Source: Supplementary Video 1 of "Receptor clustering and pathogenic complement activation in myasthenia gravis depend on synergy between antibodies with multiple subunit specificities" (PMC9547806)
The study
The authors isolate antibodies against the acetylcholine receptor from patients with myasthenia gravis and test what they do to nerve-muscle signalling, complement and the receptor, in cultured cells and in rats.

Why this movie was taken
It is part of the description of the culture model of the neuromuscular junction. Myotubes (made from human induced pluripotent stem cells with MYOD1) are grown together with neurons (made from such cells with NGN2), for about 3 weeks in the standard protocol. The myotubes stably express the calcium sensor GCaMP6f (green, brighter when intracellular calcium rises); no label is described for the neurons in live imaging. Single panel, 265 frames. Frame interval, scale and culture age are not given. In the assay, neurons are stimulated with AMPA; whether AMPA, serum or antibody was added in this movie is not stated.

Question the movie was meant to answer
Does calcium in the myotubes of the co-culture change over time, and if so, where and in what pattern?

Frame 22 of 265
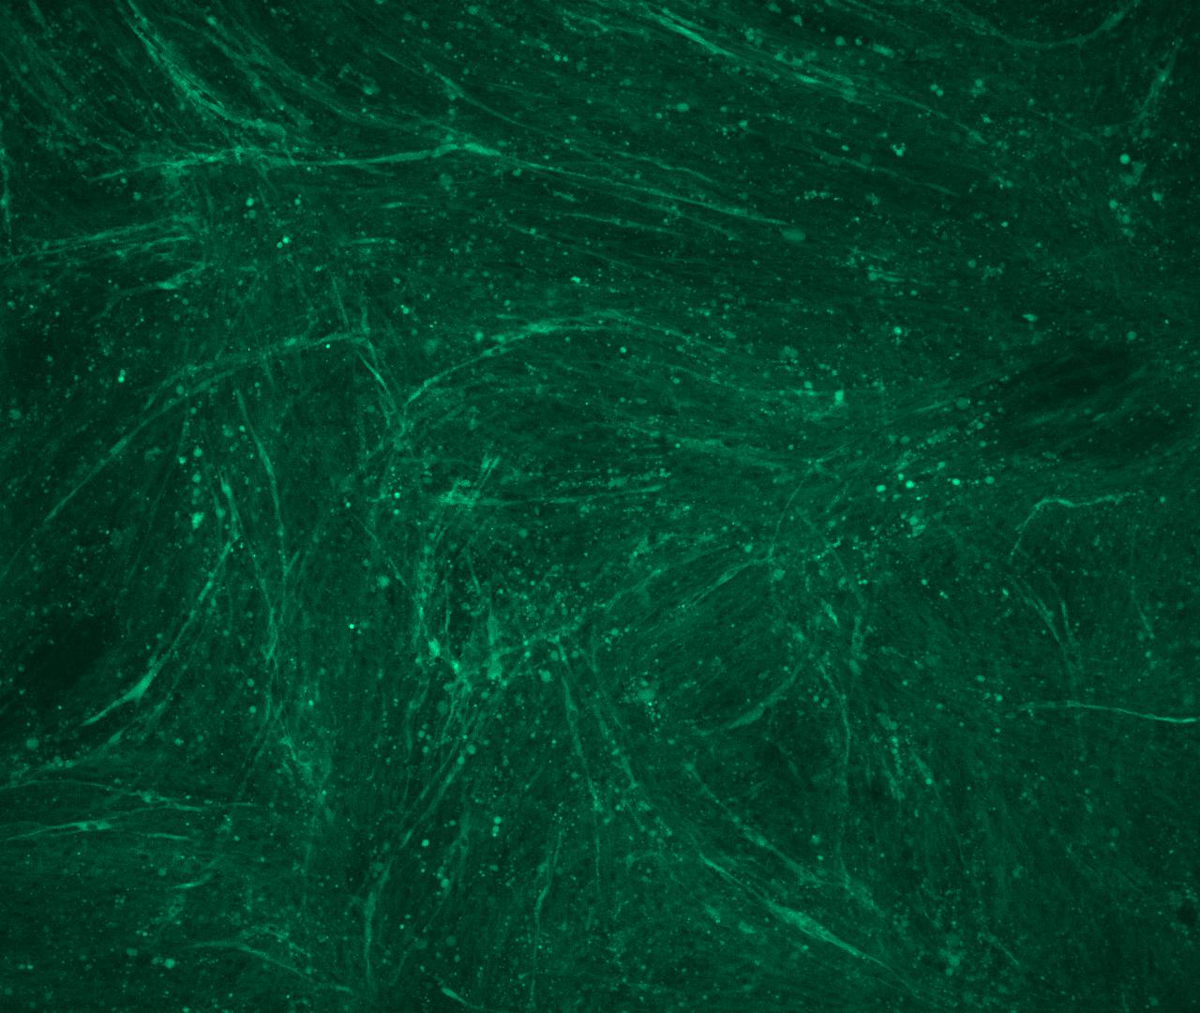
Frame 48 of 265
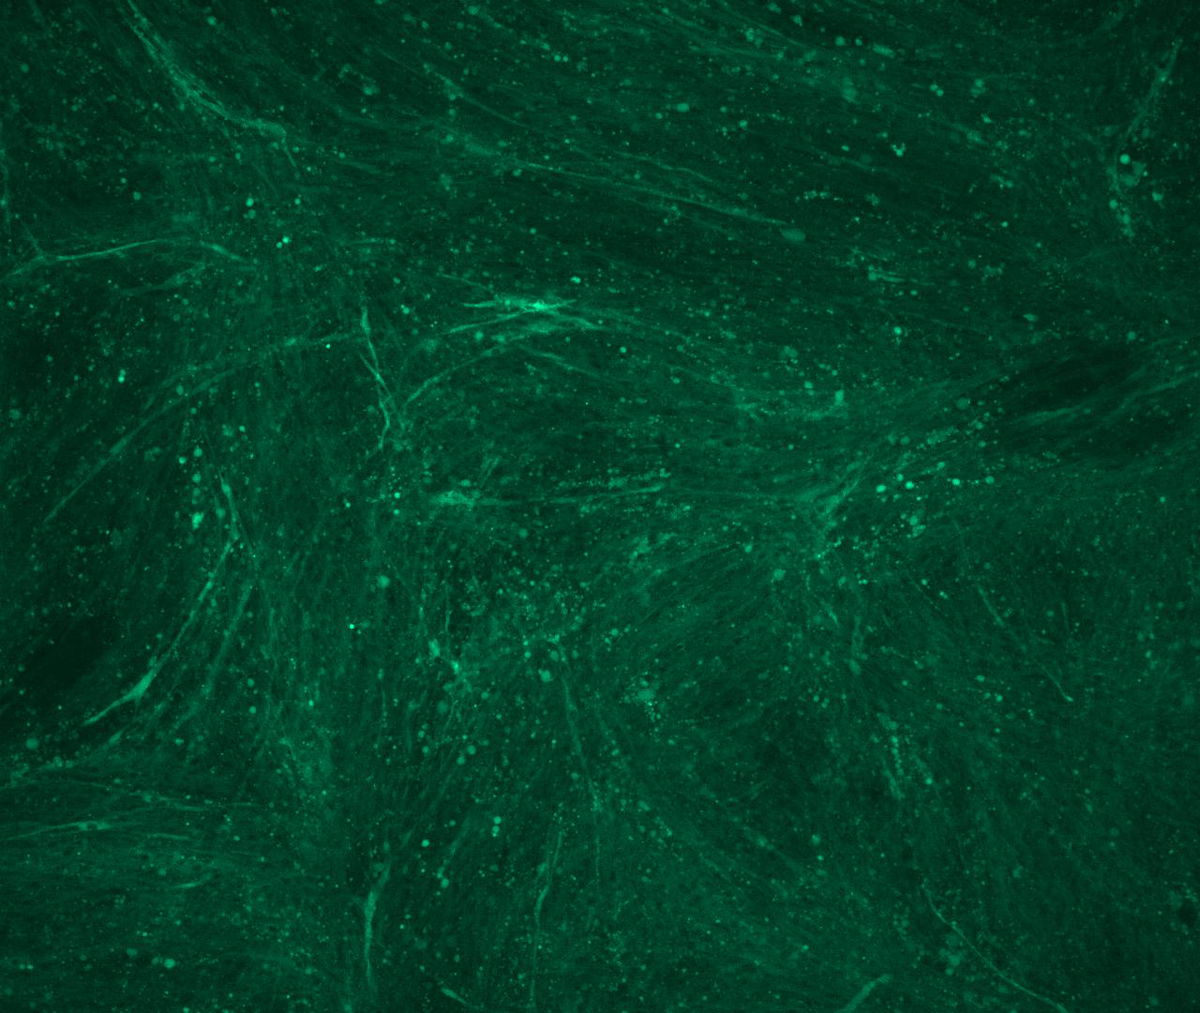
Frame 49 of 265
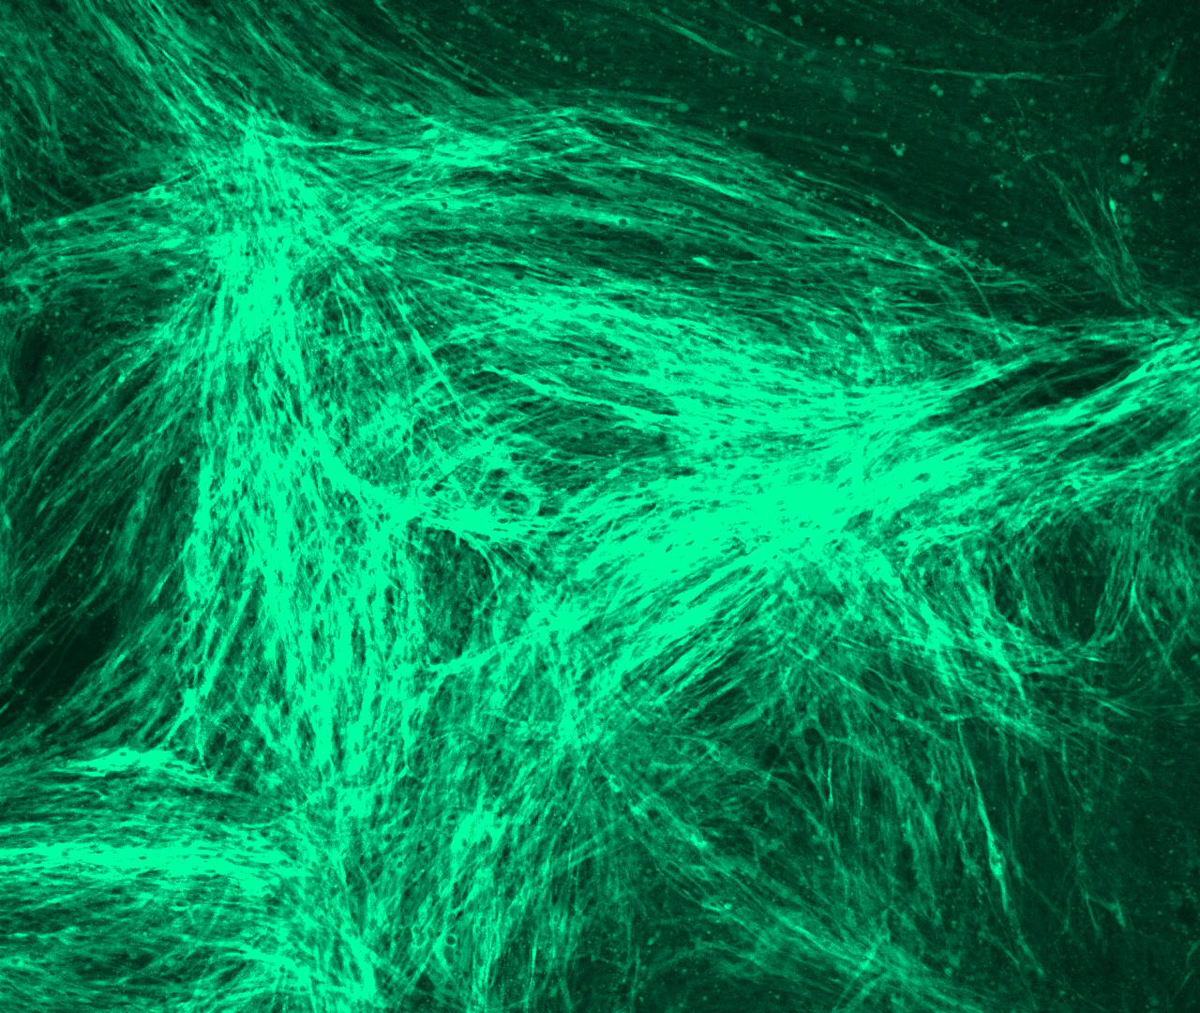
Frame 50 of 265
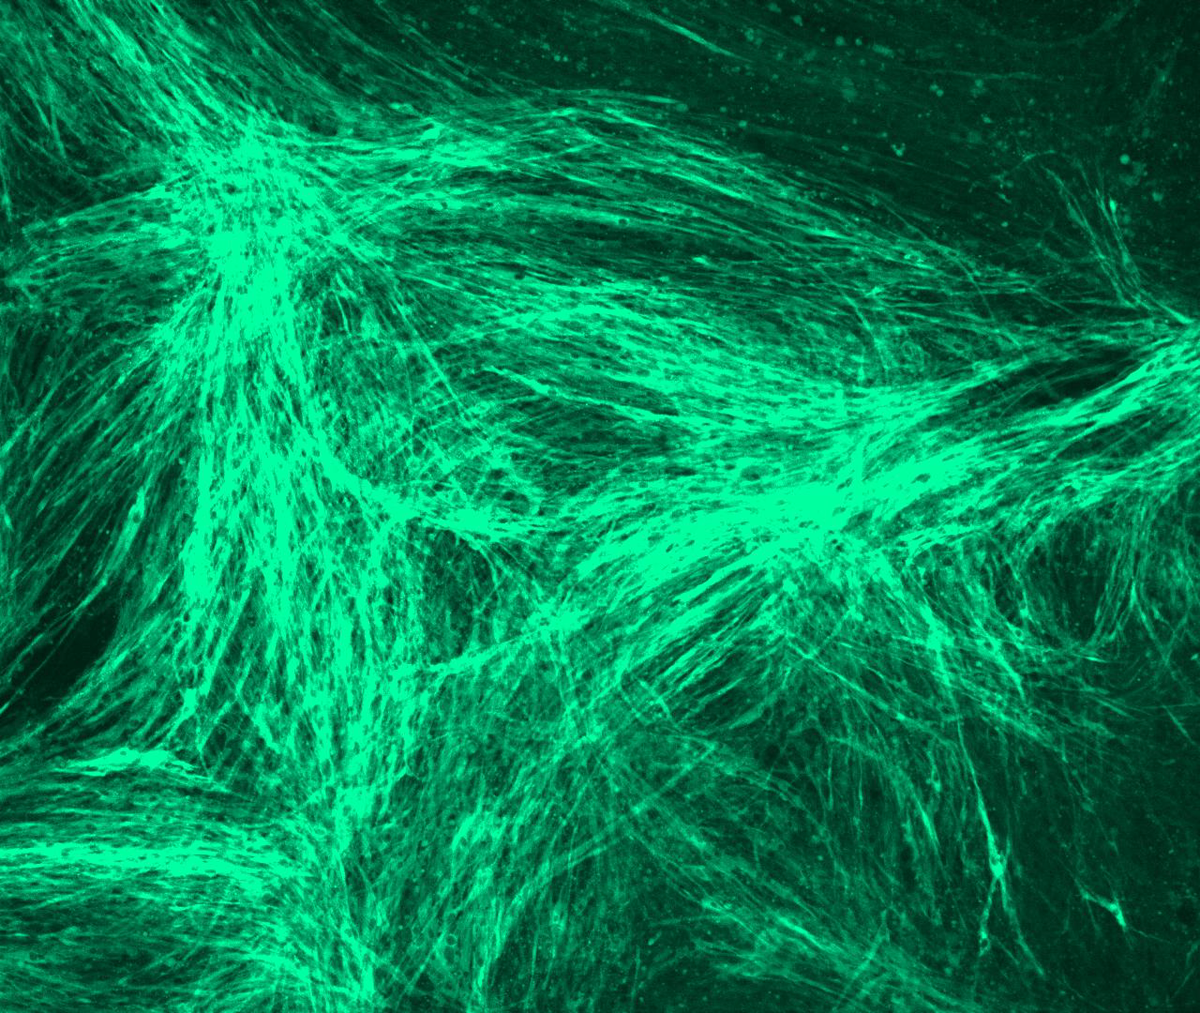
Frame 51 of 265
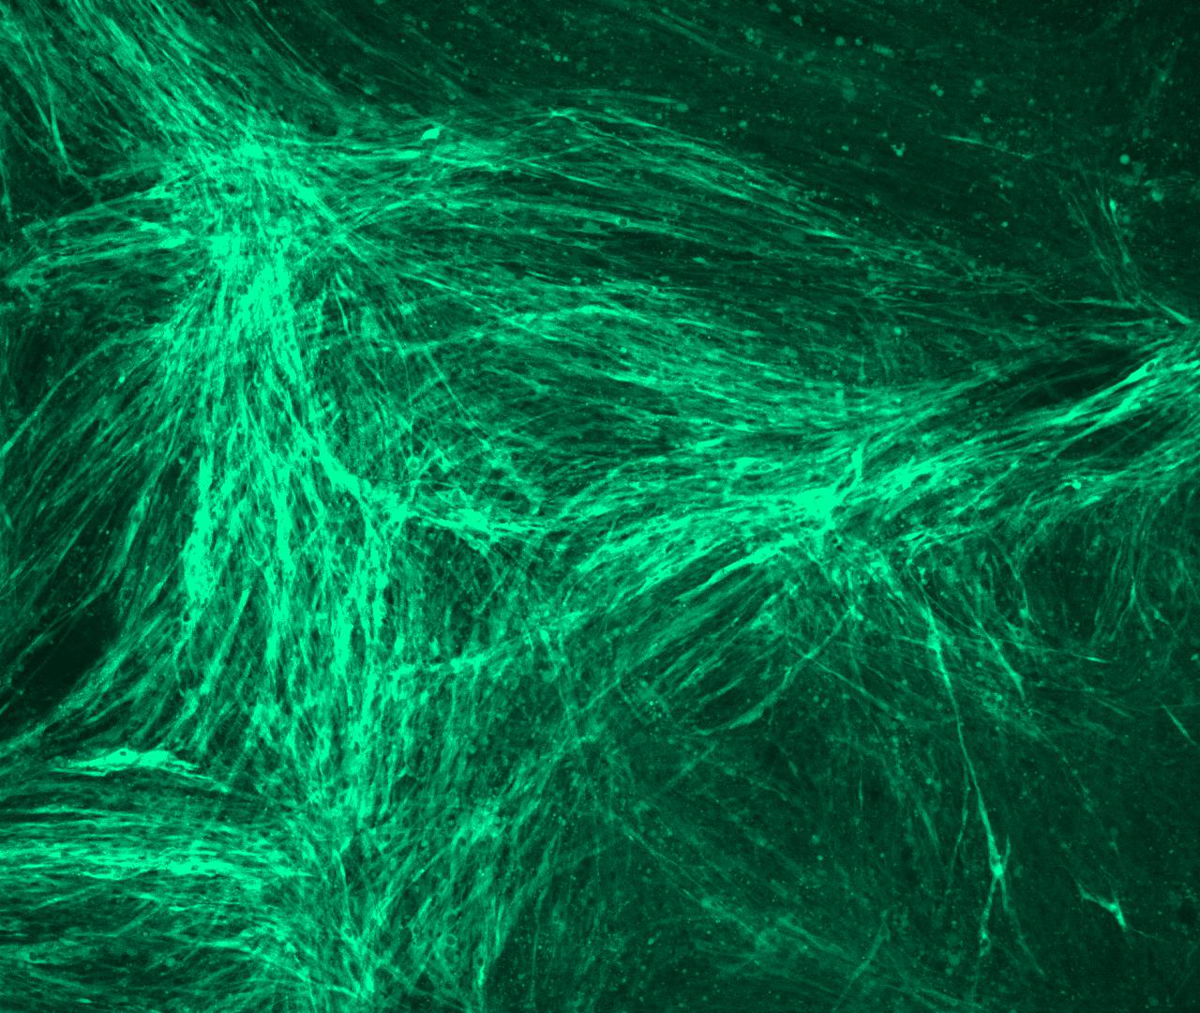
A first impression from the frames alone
Largely the same local set of myotubes fires together again and again without regular timing. Seen: fibres of the knot rise together thirteen times outside the culture-wide event, with closely similar patterns at 46, 138 and 196. Many separate fibres are involved, and most other bundles stay quiet. Established: one motor neuron can drive many fibres, and immature muscle cells can be electrically coupled. Inference: the knot behaves like a motor unit-like group or a coupled patch of muscle. The background predicts responses to AMPA, not an irregular local ensemble of this kind.

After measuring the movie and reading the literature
One patch of cultured muscle fires together repeatedly
In one movie of a human nerve-muscle culture, one local group of muscle fibres lights up together about eleven times with overlapping membership; what drives it is untested.

The tests that would show the cause are missing. Neurons are unlabelled, no receptor, sodium-channel or gap-junction blocker is known to have been used, and the frame time is not given. The paper's other movie shows different cells. What follows concerns one knot of fibres in one movie.

What is seen is clear. Most myotubes here flash one or a few at a time, but where many converge on the right, a group brightens together eleven times outside the culture-wide wave at frame 49; eight of these events are large. The first reader counted thirteen, and two further bumps I tested have a different pattern. The eight large maps correlate with median 0.56, against about zero for other frames. The reader's examples 46 and 138 reach only 0.39.

My first fibre outlines came from the events themselves, which favours the claim. I repeated the test with outlines from the frame 49 wave. Fibre segments that joined at least three of six events joined 74% of the other five, against 18% for the rest; a second outline set gave 62% and 17%. Overlap was about twice the shuffled value. About eight parallel strands recur on one flank, so one branched cell is unlikely, though a few are not excluded.

Crowding does not explain it. Of 99 windows across the field, the six with at least three such episodes all lie at the knot, and 17 of 24 windows at least as bright in the wave have none. That matching is approximate because the wave clips.

Several results narrow the claim. Only 29-54% of segments join any event, 9 of 63 never do, and members spend 22% of their active frames outside the events. In one of the two outline sets, event 214 does not pass the co-activity test. Timing cannot be called random or regular. This is a loose ensemble, not a faithful motor unit.

A few neurons sharing the patch is the likeliest cause, because related cultures lose spontaneous muscle activity under receptor blockers or TTX. Coupled or partly fused myotubes remain a serious rival, since some events build up over one or two frames. Local spread is possible too.

The source paper cites this video for individual myotubes firing and plots only pooled calcium. The nearest paper opened shows local groups of fibres responding to stimulated motor neuron clusters. What is left as new is repeated, partial membership of one spontaneous group. A receptor blocker, then a gap-junction blocker, with axons labelled at the same knot, would decide between neurons and coupling.

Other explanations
1. Electrically coupled or partly fused myotubes with a local pacemaker: about 28%. For: strands touch or cross at the knot, and activity grows over frames in some events (164: 19%, 39%, 67% of segments). Against: 9 of 63 segments in the same knot never join and members fire alone, though patchy coupling would allow both.
2. Local chemical or mechanical spread from one twitching cell: about 12%. For: signal relative to the wave in frame 52 falls from 0.36-0.38 within 120 px to 0.09-0.10 beyond 320 px; shifts up to 0.4 px at events. Against: control fibres are also uneven along their length, so the fade does not prove a local signal.
3. A few branched myotubes: about 8%. For: branches cannot be traced through the knot. Against: about 8 parallel strands whose membership varies between events.
4. Motion, focus, display or crowding artefact: under 2%. Against: 17 of 24 windows at least as bright in the wave show no such episode; no drift or clipping in the spontaneous events.

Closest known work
Nearest: PMC6516829 (opened, passages read): GCaMP6 human muscle with motor neuron clusters; fibres near a cluster respond to glutamate, fewer with distance (connectivity length about 1.04 mm). Same: a local group of fibres tied to neurons. Differs: stimulated, 3D, spontaneously active fibres subtracted. Left as new: per-fibre membership of one spontaneous local group over 11 events.
PMC7599749 (opened): spontaneous synchronous contractions of human myotubes with rat cord explants, stopped by bungarotoxin; no per-fibre membership in the passages read.
PMC10730704 (opened): curare stops spontaneous muscle calcium but not neuronal activity; light on neurons gives synchronous contraction.
PMC8647380 (opened): spontaneous myotube calcium only with motor neurons, abolished by TTX and tubocurarine; single fibres.
PMC8175425 (opened): spontaneous whole-tissue twitches driven by motor neurons, stopped by tubocurarine; force only.
PMC12817423 (opened): myasthenia serum on GCaMP6 muscle; stimulated responses.
PMC7064368, PMC9738074: search abstracts only, not opened.

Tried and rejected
Drift, repeated frames and clipping, motion and crowding do not explain the events. Circular choice of segments: repeated with segments from the wave only; the overlap held but participation fell from 39-70% to 29-54%. My earlier wording that the upper part is nearly silent at 214, 232 and 238 was wrong: it is weak (z 6-8). 'Without regular timing' is not established either way. A local rather than whole-fibre signal is not claimed: the wave clips, control fibres are uneven, and one control path missed its fibre. A second ensemble: the next distinct co-active regions are 1165 quarter-scale pixels against 2932 and look like single narrow bundles.

